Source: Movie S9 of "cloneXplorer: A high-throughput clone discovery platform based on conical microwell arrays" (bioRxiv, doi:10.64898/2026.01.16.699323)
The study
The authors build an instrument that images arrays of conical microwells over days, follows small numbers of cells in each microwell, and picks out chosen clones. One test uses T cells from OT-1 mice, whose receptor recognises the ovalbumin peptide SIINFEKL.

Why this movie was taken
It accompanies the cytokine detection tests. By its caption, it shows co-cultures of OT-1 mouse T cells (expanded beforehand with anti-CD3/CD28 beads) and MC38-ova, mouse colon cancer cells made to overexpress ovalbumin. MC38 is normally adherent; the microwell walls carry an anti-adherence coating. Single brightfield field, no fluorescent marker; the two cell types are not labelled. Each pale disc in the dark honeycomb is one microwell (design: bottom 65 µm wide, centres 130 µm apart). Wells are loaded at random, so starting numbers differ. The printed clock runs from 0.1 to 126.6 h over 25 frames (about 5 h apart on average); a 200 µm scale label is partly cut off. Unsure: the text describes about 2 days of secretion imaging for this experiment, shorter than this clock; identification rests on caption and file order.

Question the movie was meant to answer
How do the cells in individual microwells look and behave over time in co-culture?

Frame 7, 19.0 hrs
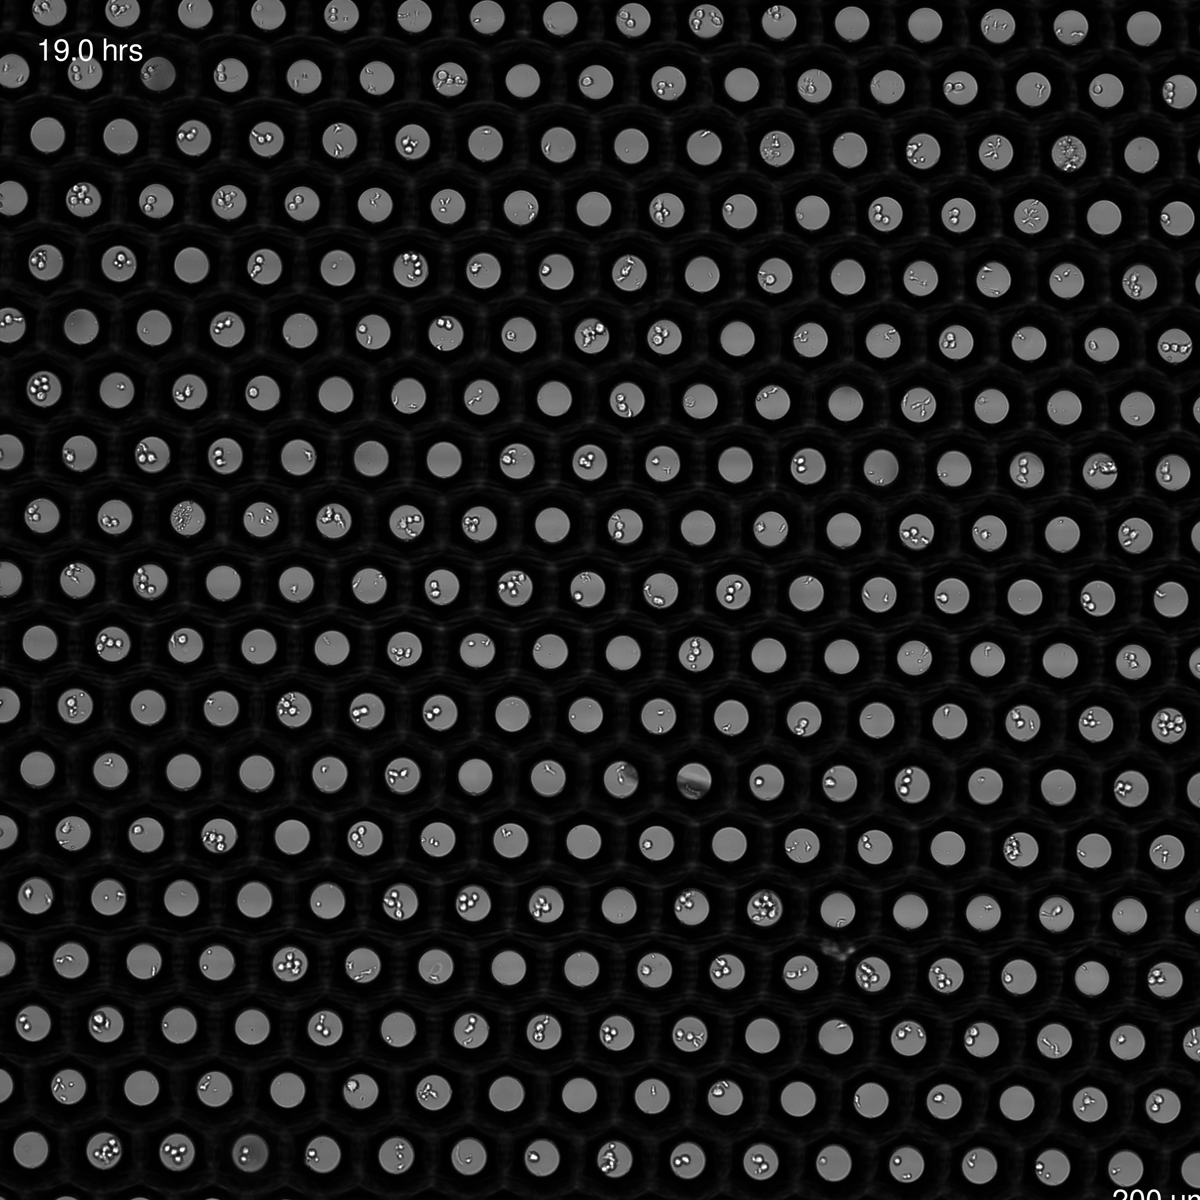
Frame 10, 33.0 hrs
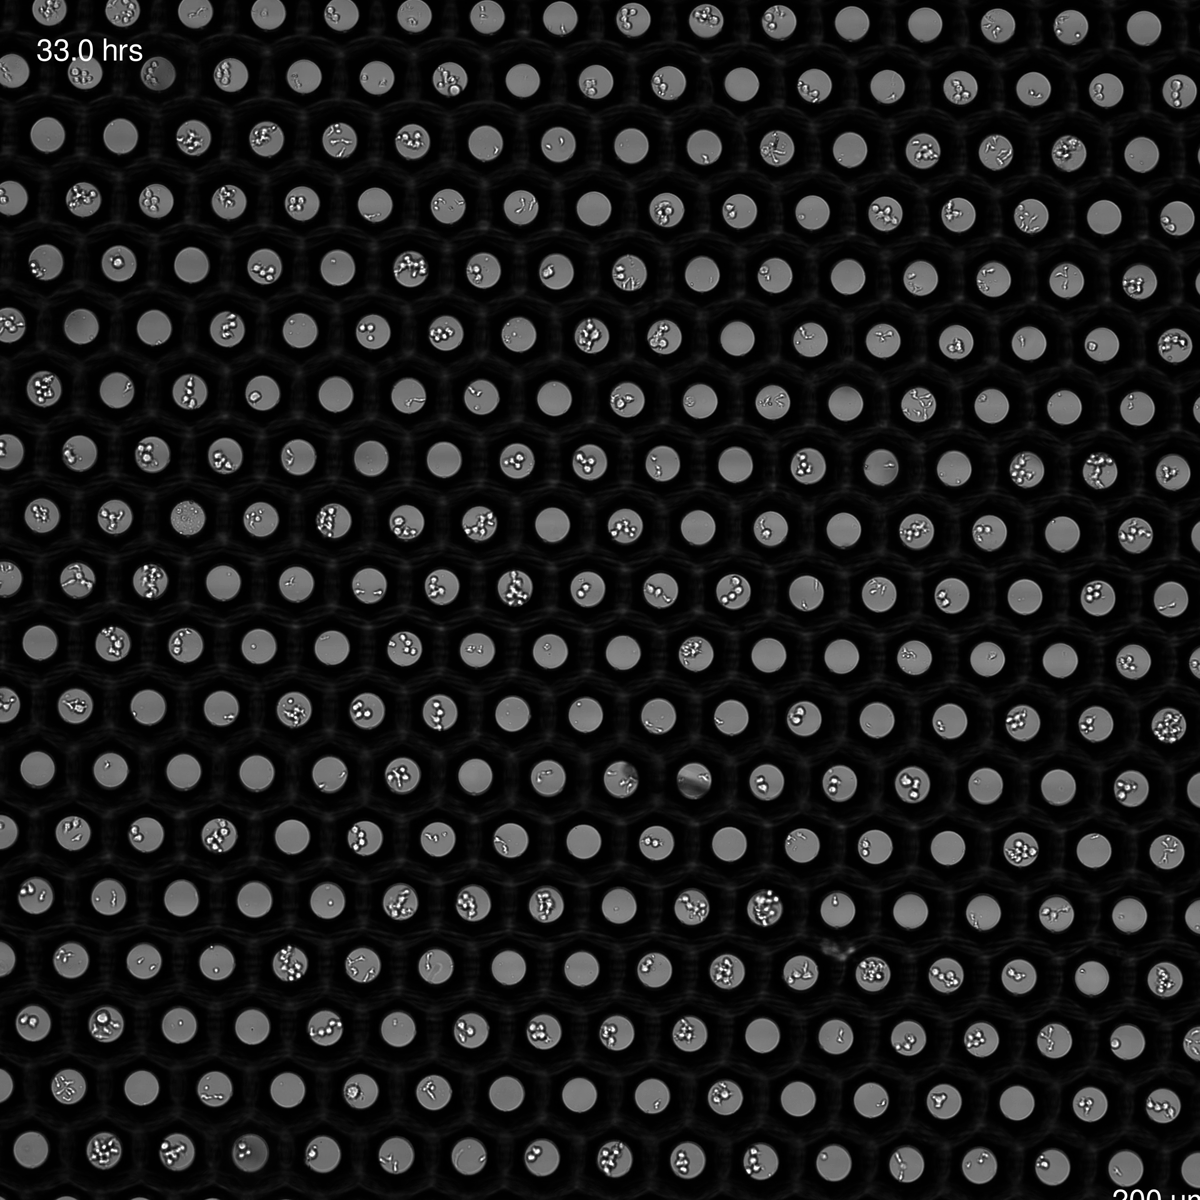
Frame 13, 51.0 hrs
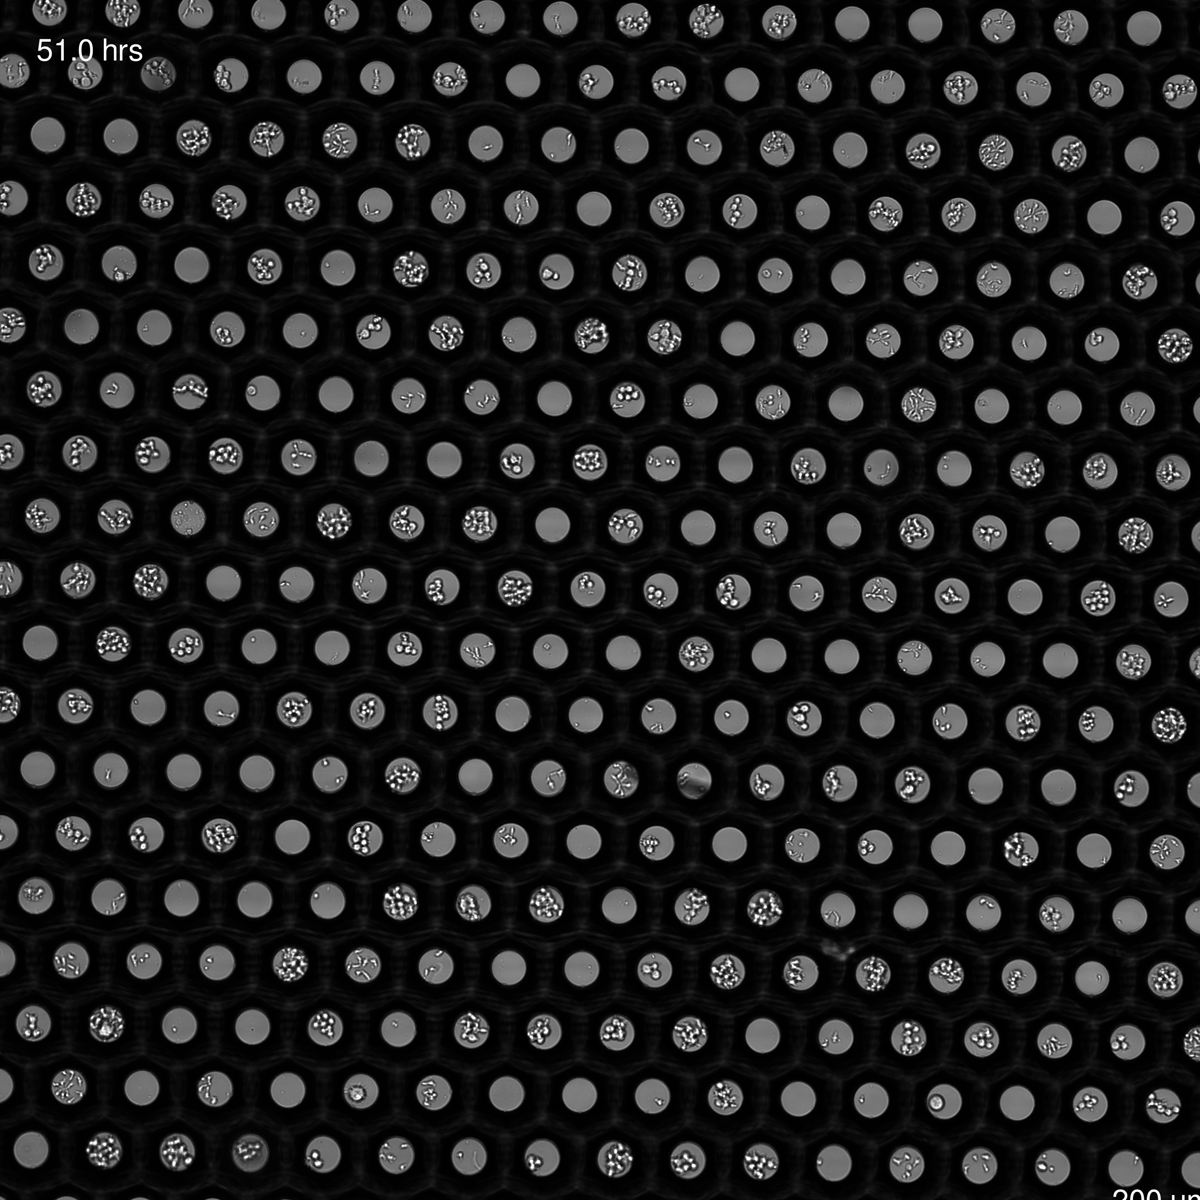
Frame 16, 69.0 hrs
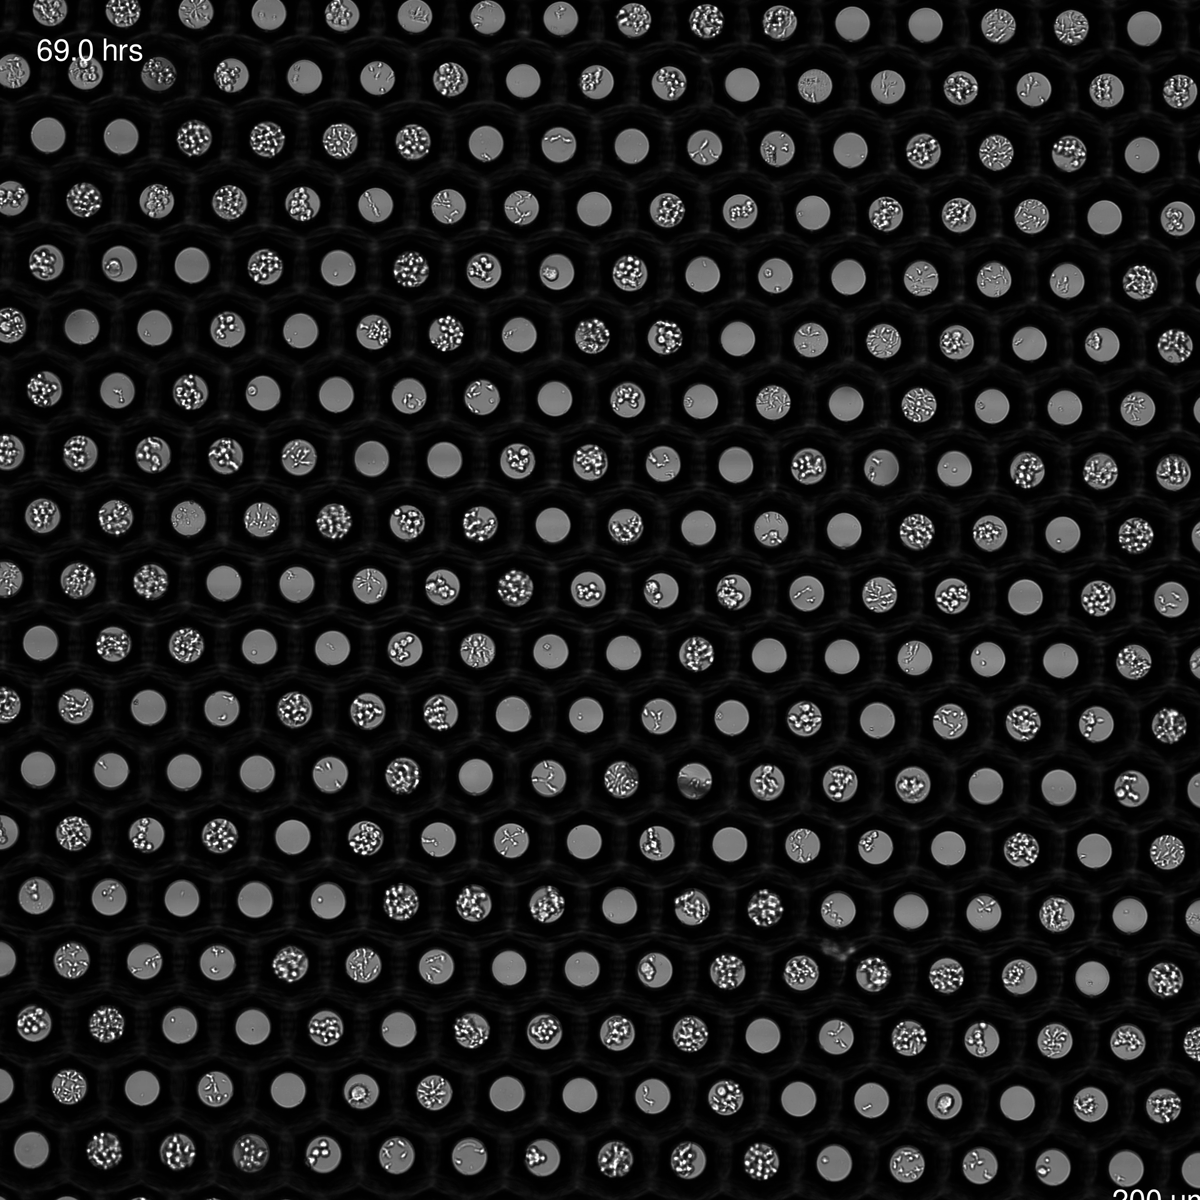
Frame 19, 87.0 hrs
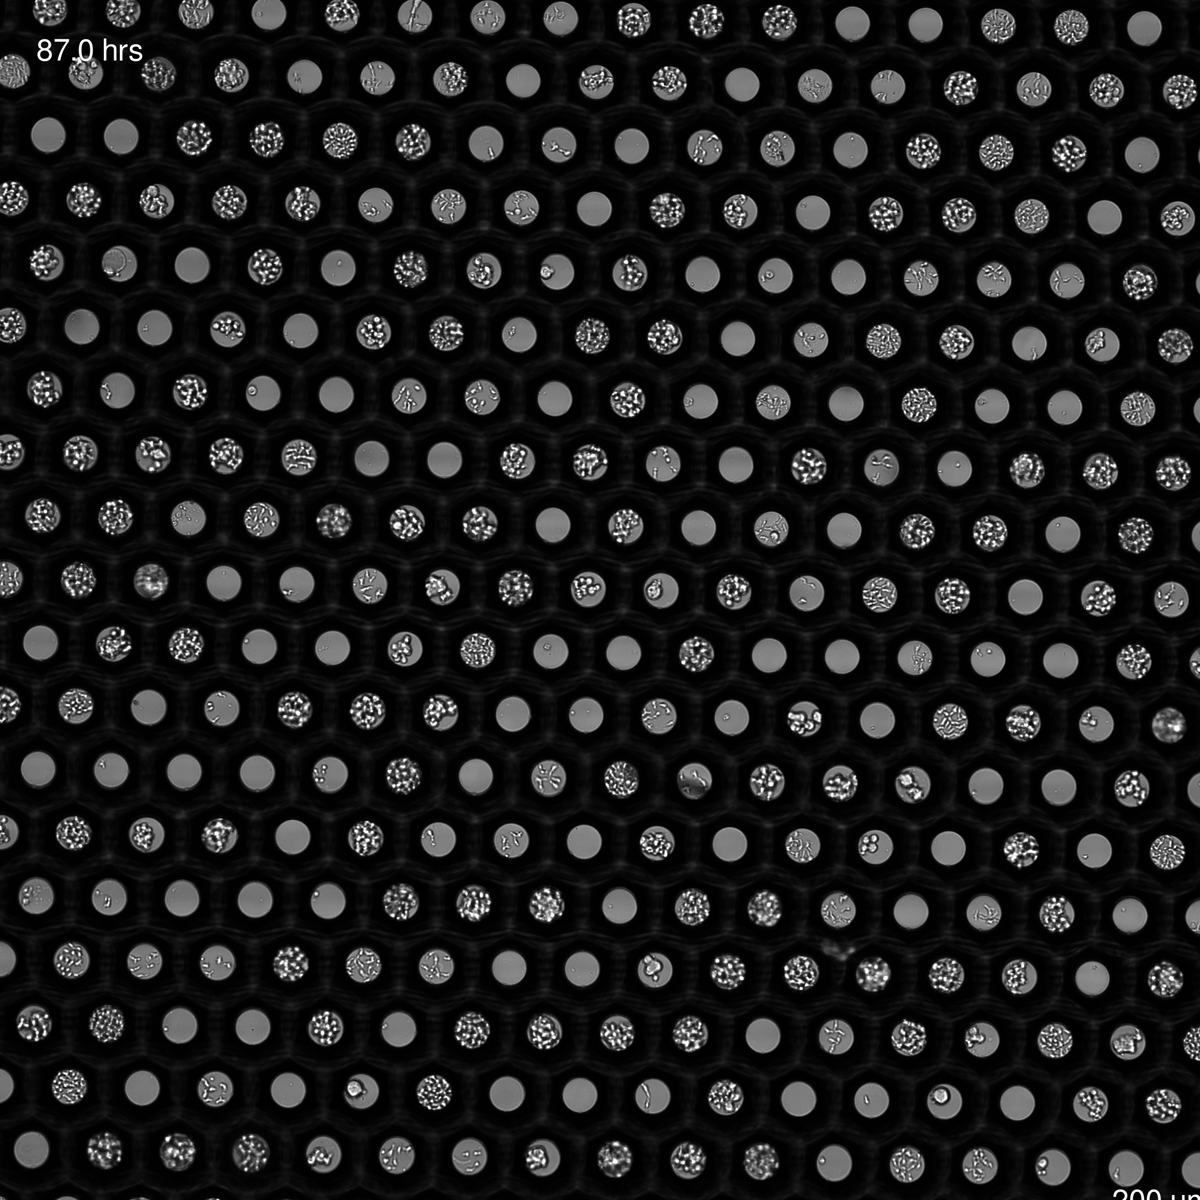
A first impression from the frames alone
Large cells disappear and small motile cells take over in a minority of mixed wells, at widely different times. Frames and notes: in a few wells, large round cells (probably MC38-ova) are present in one frame and gone or granular in the next one or two, while elongated small cells (probably OT-1) remain and multiply. Most mixed wells show no such takeover. Established: OT-1 killing can need several hits per target (PMC8410835), which would give late, variable outcomes. Inference: each well may be decided by a threshold, such as T cell number per target, rather than by first contact. Against this, large cells were lost in about 11 of 85 mixed wells and about 3 of 57 wells that began without small cells, so spontaneous death followed by T cell growth is not excluded.

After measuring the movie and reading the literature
In a few wells, T cells replace tumour cells
In 7 of 84 tiny wells that began with both cell types, the large tumour-like cells vanished, at times from about 15 to 100 hours, and small T-like cells took over; whether the T cells killed them, and whether T-cell number decided it, cannot be settled from this unlabelled movie.

The tests that would establish killing cannot be run: there is no brightfield field with antigen-negative targets or other T cells, no viability dye and no focal stack. What can be counted is this. In 7 of 84 wells scored as starting with both cell types, the large cells disappear and small elongated cells persist and multiply. Four more change gradually and five lose their large cells without outgrowth. The takeovers fall at about 15-19, 19-23, 39-51, 57-63, 57-69, 93-104 and from about 98 h. Most mixed wells fill with coarse, bright material like wells of large cells alone.

The movie carries a label of its own: only small cells are present at 0.1 h and large cells arrive by 2.1 h. Wells empty at first are therefore T-free controls (inference). Against those controls the excess is weak: 12/84 against 3/61, p=0.10; 12/92 against 3/53, p=0.26, with an automatic label; 5/84 against 4/61 for wells that fail to fill. A texture classifier checks T-like, p=0.24; T-like and filled is 6/84 against 0/61, but a T-free well can hardly become T-like.

Killing by a minority of OT-1 cells remains the best explanation, about 60%. Multiplied large cells were lost in wells 271 and 167, while no T-free colony that had multiplied was lost, and the paper finds IFN-gamma in about 11% of OT-1 + MC38-ova wells. Takeover itself is weak evidence, since 51 of 71 small-only wells become dense unaided.

Evidence on the threshold conflicts. Starting T coverage and ratio do not predict takeover (p=0.81, 0.57). The small-to-large area ratio at 7-23 h is higher in wells that lose later (7 against 68, p=0.011), but this was found after looking and takeovers were selected for T growth. The direct test, ratio just before loss against wells still at risk at the same time, is null (12 losses, p=0.30; 7 takeovers, p=0.94). The area measure is crude and events are few, so a dependence is neither shown nor excluded.

The paper uses this movie only for spheroid growth, yet reports the same kind of event for a human clone in Fig. 6i-j and Movies S12-S13. Delayed, density-dependent OT-1 killing of ova-bearing melanoma is published (PMC8410835), and heterogeneous late killing in microwells has been modelled (PMC7386628). Movie S10's secretion could not be matched to these wells.

Verdict: real observation, cause and mechanism untested, a new case of a known kind.

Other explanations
1. Spontaneous death of large cells, then ordinary T growth: about 30% as main cause. For: 3/61 T-free wells lose their large cells; 51/71 small-only wells become dense unaided; group comparisons are not significant. Against: no T-free colony that had multiplied was lost (0 of the 57 wells other than 62, 77, 90, 158).
2. Multi-hit damage or a local-number threshold (a form of the killing explanation): about 20%. For: late, spread times and the 7-23 h ratio. Against: null time-matched test; losses with only 1-2 small cells by eye (267, 290, 33, 65). The takeover times also fit a single random step.
3. Large cells hidden above focus by a dense T layer: about 30% for the gradual wells 76, 78, 198, 223, and possible in dense 271 and 247; unlikely in sparse 17, 267, 290. Untestable without focal stacks.
4. A blast or dividing T cell read as a target: possible for 290.

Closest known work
Nearest: the source preprint's own Fig. 6i-j (opened): a minority of wells lose targets and T cells grow, with controls. New here: only OT-1/MC38-ova over five days, uncontrolled.
- PMC8410835 (opened, passages): OT1 on B16F10/OVA; over 90% of single contacts fail, killing is delayed and density-dependent by additive hits. Same: OT-1 against an ova-bearing solid tumour, low early killing. Differs: B16 in 3D culture over 24-30 h, damage reporters, perforin control.
- PMC7386628 (opened, passages): simulations of published single-CTL microwell data; multi-hitting gives late, heterogeneous killing and cannot be identified from population statistics alone. This limits the threshold reading.
- PMC12872491 (opened, passages): OT-I against OVA-E0771; not microwells, not the same result.
- PMC4820656, PMC2980494, PMC3990296 (search listings only, not opened): NK or CAR-T cell studies in microwells or nanowells.

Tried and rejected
Drift and brightness artefacts. Linking Movie S10 rings to S9 wells (no match). Bright-blob density as takeover marker: overlaps between pure classes; flags 12, 76, 78, 247, 267, 290 and misses 17 and 129. Starting T coverage or ratio as predictor (null, low power). Time-matched ratio before loss (null). Early 7-23 h ratio (positive, kept as a post hoc lead only). Objective frame-1 label instead of my eye (difference shrinks to p=0.26).

